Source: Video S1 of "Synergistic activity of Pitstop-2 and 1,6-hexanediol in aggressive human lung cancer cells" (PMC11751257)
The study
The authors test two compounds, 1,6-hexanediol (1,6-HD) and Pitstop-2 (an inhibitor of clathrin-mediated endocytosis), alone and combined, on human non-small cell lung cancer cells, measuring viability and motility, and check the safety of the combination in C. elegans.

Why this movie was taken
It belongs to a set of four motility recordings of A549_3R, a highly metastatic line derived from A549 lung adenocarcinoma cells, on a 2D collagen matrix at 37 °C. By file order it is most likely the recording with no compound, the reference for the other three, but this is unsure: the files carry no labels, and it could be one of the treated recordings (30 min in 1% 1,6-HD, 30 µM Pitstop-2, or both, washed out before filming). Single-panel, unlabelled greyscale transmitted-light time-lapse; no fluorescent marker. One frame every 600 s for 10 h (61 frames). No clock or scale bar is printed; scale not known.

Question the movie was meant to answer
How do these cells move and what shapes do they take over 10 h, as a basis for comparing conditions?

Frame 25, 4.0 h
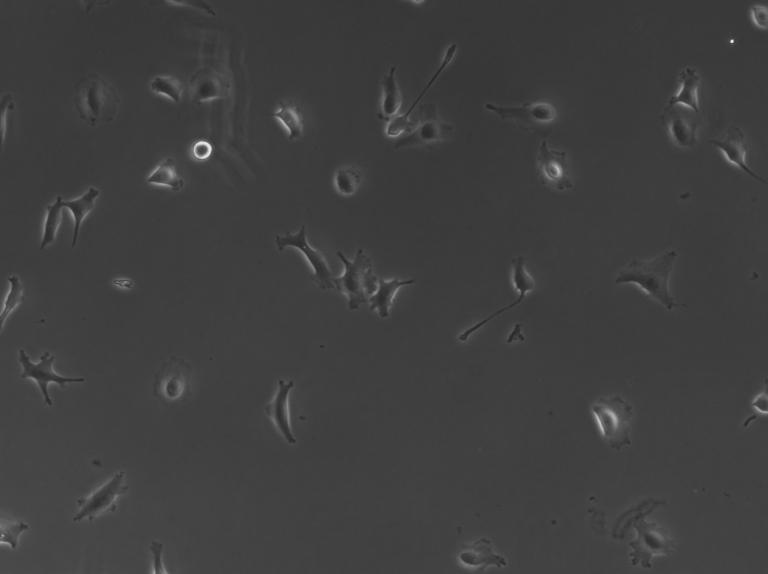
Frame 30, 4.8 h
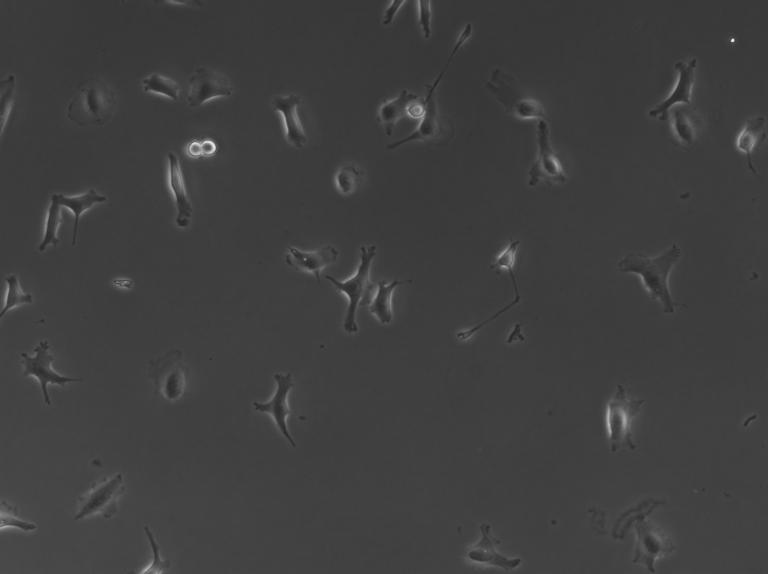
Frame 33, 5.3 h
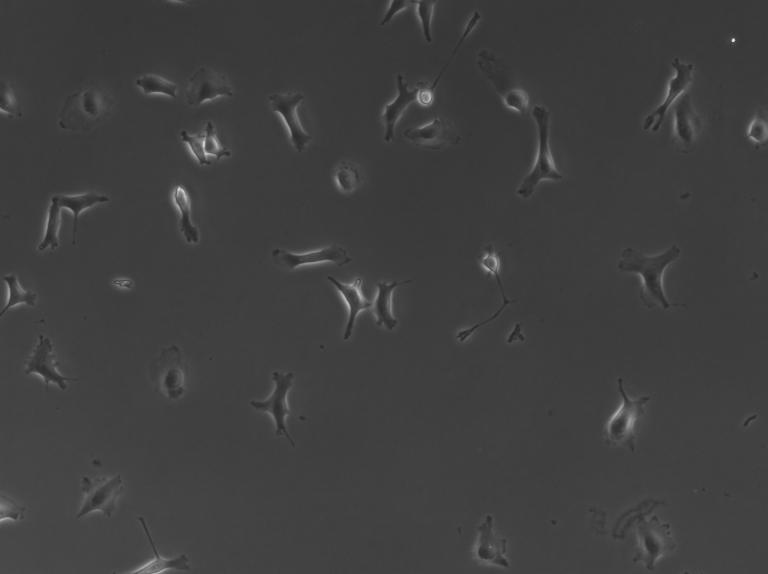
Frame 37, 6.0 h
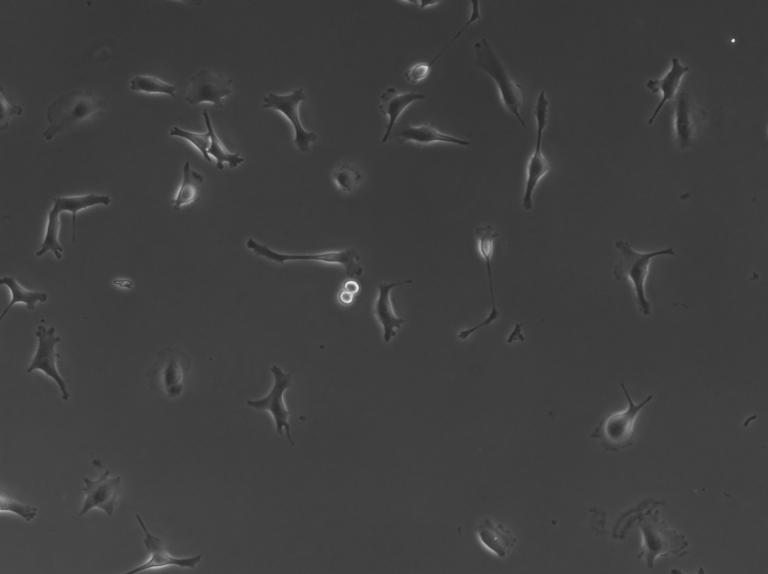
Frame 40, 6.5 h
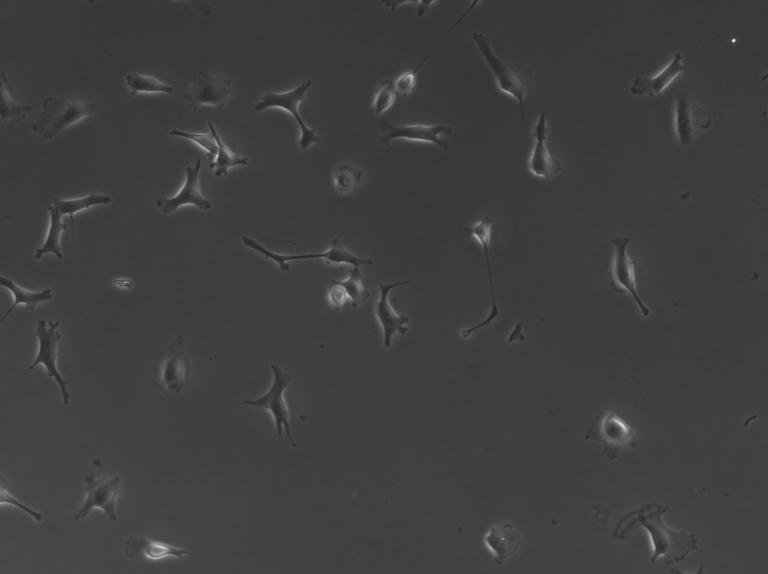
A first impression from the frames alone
Protruding front separated from a small, rounded cell body by a long thin strand. Seen: after releasing its lower end by 3.7 h the body rounds up, while the paddle-shaped tip keeps advancing to about 6 h and the body follows along the strand; a taut strand is still visible at 9.0-9.5 h and is lost by 9.8 h. Inference: protrusion at the tip and contraction of the body can run at the same time in separate compartments, and the strand carries both force and material. Neuron-like or strand-guided nuclear movement would give this arrangement, but a passive body reeled in by an elastic strand is possible.

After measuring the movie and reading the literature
Cancer cell trails its advancing front, then reverses
In one lung cancer cell, the front crept on at a steady pace for about two hours while the rounded body followed about 100 pixels behind on a thinning thread, and then the body turned back with the thread still attached.

This finding rests on one cell: 1 of 8 inspected closely, and in none of the 4 cells inspected in the other three movies. Force, contraction and nuclear position cannot be tested without labels, and the tip leaves the field at about 5.8 h.

Migrating cells usually tie front, body and rear together. Here the tie becomes a thread. Between 2.0 and 3.3 h one of two presumed sisters stretches into a bipolar spindle; by 3.7 h its lower end has let go and the body then rounds up. The paddle-shaped upper tip hardly reacts: 25 px/h before release, 27-28 px/h after. A fixed mark stays within about 1 px, so the tip does advance, and process and body are continuous in the frames viewed.

The body follows, about 68 px in 2.2 h. Spacing first grows from 100 to 108 px and then falls to 95. Fast recoil does not fit the first hour; modest contraction may contribute in the second, when the body is faster than the tip. The strand loses about half its line depth, mainly on the tip side of a nearly stationary point, while the stretch nearer the body stays dark. Stretching plus reabsorption would explain that. Against it, integrated darkness falls less and not at all near the body, and a neighbour's process overlaps the strand base at f29-32.

The main correction is that after 5.8 h the body turns and retreats at 32 px/h. The strand meets the tip stalk at a kink that later disappears, which suggests tension but does not measure it. From then on it looks like a trailing tether rather than a guide, though the body moves up again late in the movie. By eye the strand lasts to 9.7 h and is gone at 9.8 h; automated detection could not confirm this.

Looser relatives occur: a second cell here wanders on a kinked strand around a nearly static paddle, and all three other movies have long processes, tails or a cut-off piece. The nearest of these looks opposite, its tip stopping once the rear lets go.

The paper reports tracks, distance, speed and structural index. The nearest known work opened is saltatory movement along axon-like protrusions in small cell lung cancer, with soma reversal in Schwann cells and dendritic cells torn into motile pieces. What is left as new is the combination in this one cell, so it is a new case of a known kind. Nuclear, actin and myosin labels and a wider field would test the mechanism.

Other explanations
1. Neuron-like nucleokinesis (tip pulls, body contracts and moves along the process). For: body faster than tip at f29-36, spacing 108 to 95 px. Against: no repeated cycle, and the body reverses. Nucleus not labelled, so not tested. About 0.2.
2. Passive elastic recoil alone. For: rounding after release, modest late shortening. Against: spacing did not fall in the first hour after release but rose 100 to 108 px. About 0.1.
3. Body moved mainly by neighbours. For: contacts at f25-35 and from f39. Against: by eye the body is free at f36-37, as it turns; does not explain tip advance. About 0.15.
4. Tip belongs to another cell: not supported; process and body are continuous in the frames viewed from f13 to f35.
5. Drift, focus or compression: cannot give more than 50 px of tip travel, as a fixed mark stays within about 1 px; compression does limit the late strand.

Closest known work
Nearest: PMC6940020 (opened in passages): small cell lung cancer cells with axon-like protrusions make saltatory movements along them in 2D time-lapse. Same: lung cancer, long process, body moving along it. Left as new: non-small-cell line, tip speed unchanged across rear release, thread thinning, reversal with the thread attached, in one cell.
PMC7265309 (opened): dendritic cells with defective microtubules or Lfc have competing protrusions that keep migrating until the cell ruptures into motile pieces; differs in cell type and perturbation.
PMC3522601 (opened): Schwann cell soma pulled by an adherent front; the soma can reverse, rarely without myosin or actin treatment; differs in cell type.
PMC11790904 (opened): process extension raises membrane tension and triggers somal translocation in neurons.
PMC4848558 (opened): long trailing ends after Rho/ROCK inhibition in monocytes.
PMC7842913 (opened): failed rear retraction with dragging and fragmentation.
PMC5862898 (opened): thin tethers between 4T1 cells.

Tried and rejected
Automatic late-strand detection, f43-61: inconclusive, kept as a caveat. First kymograph looked like a thinning wave running to the body; in image coordinates the boundary is near-stationary for about an hour, so flow to the body is not claimed. Integrated-darkness step fit: noisy after f30, and it shows weaker thinning. Tip from a second cell: not supported. No micrometres given, as the scale is unknown; which treatment the movie shows is also unsure.

